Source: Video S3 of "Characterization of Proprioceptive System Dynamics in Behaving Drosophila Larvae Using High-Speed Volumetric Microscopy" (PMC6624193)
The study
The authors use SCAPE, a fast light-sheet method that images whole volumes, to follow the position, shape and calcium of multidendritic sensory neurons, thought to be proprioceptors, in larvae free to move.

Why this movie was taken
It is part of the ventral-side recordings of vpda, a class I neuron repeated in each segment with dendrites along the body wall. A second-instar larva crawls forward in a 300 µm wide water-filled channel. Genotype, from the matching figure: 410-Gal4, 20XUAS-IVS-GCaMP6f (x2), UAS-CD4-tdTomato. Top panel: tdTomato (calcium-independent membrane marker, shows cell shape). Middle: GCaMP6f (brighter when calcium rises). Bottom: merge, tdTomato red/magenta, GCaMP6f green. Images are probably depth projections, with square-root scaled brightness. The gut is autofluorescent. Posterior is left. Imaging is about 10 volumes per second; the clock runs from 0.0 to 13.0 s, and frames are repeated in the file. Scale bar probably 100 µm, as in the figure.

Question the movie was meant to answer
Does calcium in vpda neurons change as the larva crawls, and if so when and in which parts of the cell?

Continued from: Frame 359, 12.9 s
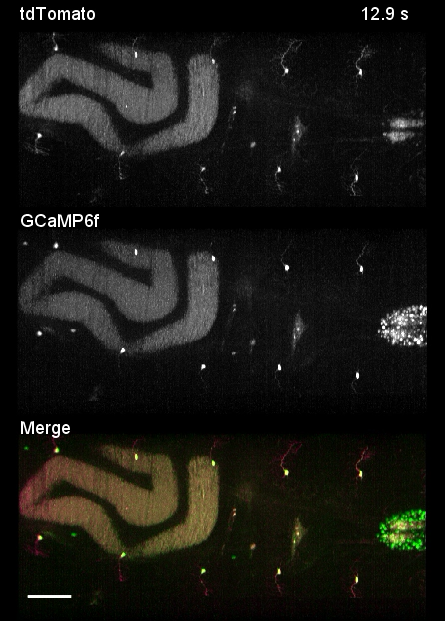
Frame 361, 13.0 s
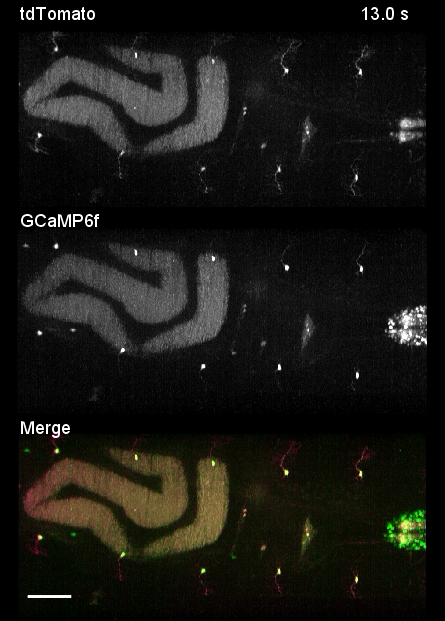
The recording ends mid catch-up, with the body wall at rest and the viscera still sliding headward inside it. In this last 0.1 s the gut, the midline structure and the small marked bodies each advance about 22–25 µm, faster than their average over the preceding 0.3 s. The nerve cord speeds up too but gains only about 15 µm, so its lag is small here. Faint strands behind it, probably segmental nerves, remain visible.

The vpda somata hold position on both sides, and the rear pair has not begun to creep, so no fourth wave is visible. The front gut limb slides farther across the vpda soma it had reached, without a clear dendritic GCaMP6f rise. Only weak traces persist in the more anterior dendrites.

Across three strides, vpda calcium rises in dendrites and probable axons as each segment folds, then fades after it re-extends. This fits sensing of local deformation, although the movie alone cannot identify the transduction channel.

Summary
Crawling moves the larva by head-directed waves of segment shortening, and vpda neurons on the body wall respond as each wave reaches them. Their dendrites fold, GCaMP6f rises there and often in a probable axon to the nerve cord, and both recover after the segment re-extends. Three waves cross the field: about 0.3–3.1 s, 4.6–8.0 s and 9.0–12.6 s. The same segment shortens about every 5–5.5 s, and the response passes forward at roughly 0.4–0.5 s per segment, reaching thoracic neurons by 2.5 s in the first wave. This is slow beside freely crawling third-instar larvae, with strides of about 1 s (PMC9199175). Between waves (4.3–4.9, 8.4–8.8, 13.0 s) the body wall rests, with spread arbors and little dendritic GCaMP6f beyond fading traces toward the head. Gut and nerve cord then slide headward to complete the stride. Such a signal could tell the nerve cord which segment has contracted, as proposed from other work, but no downstream effect is visible here.

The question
Yes: vpda calcium rises as its own segment shortens, in dendrites and often in probable axons, in all three waves. The GCaMP6f rise trails tdTomato bundling by about 0.2 s (median of 20 neuron responses; spread about −0.2 to 0.4 s), close to the 0.2 s lag after maximal contraction reported for vpda with GCaMP6m (PMC7837678). Frames at 1.6, 6.8, 10.1 and 12.0 s show activation; 4.9 s shows rest. Dendritic GCaMP6f gains several-fold on tdTomato, so bundling alone is not the cause. The movie answers clearly whether and when, and partly where: somata are bright even at rest, so their changes are hard to judge, and thin axons are seen intermittently. Indicator kinetics and 0.1 s sampling contribute to the lag. It cannot show the transduction mechanism.

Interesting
1. One side leads the other in all three waves: its segments move about 0.15–0.2 s earlier, one to two volumes. Calcium usually follows the same order, but with a smaller, less regular lag (6.8, 10.5–12.0 s). Because the same side always leads, a slight bend or roll of the body is likely, and sampling limits precision. Its use as turning or posture information is speculative. Test: compare left–right lags in straight and bending larvae at faster volume rates, and silence vpda on one side.

2. Viscera shuttle against the body wall: as each wave passes, a midline structure is set back about 160–180 µm tailward, and in waves two and three the gut's front limb re-forms by about 150–180 µm farther back. Both then surge headward past resting vpda without visible dendritic calcium rise (8.4–9.0, 12.9 s). Forward visceral pistoning is known (PMC4959844); here it suggests vpda ignore visceral motion. Confidence is moderate, since projection hides contact and the gut leaves the imaged depth in mid-step. Test: examine single depth planes and press or move the gut without folding segments.

3. Small bodies near the vpda rows carry GCaMP6f but little tdTomato (10.1, 13.0 s). They may be other Gal4-expressing cells, or cells with poor membrane labelling. Their identity is uncertain. Test: stain for neuronal and glial markers, and trace them in volumes.

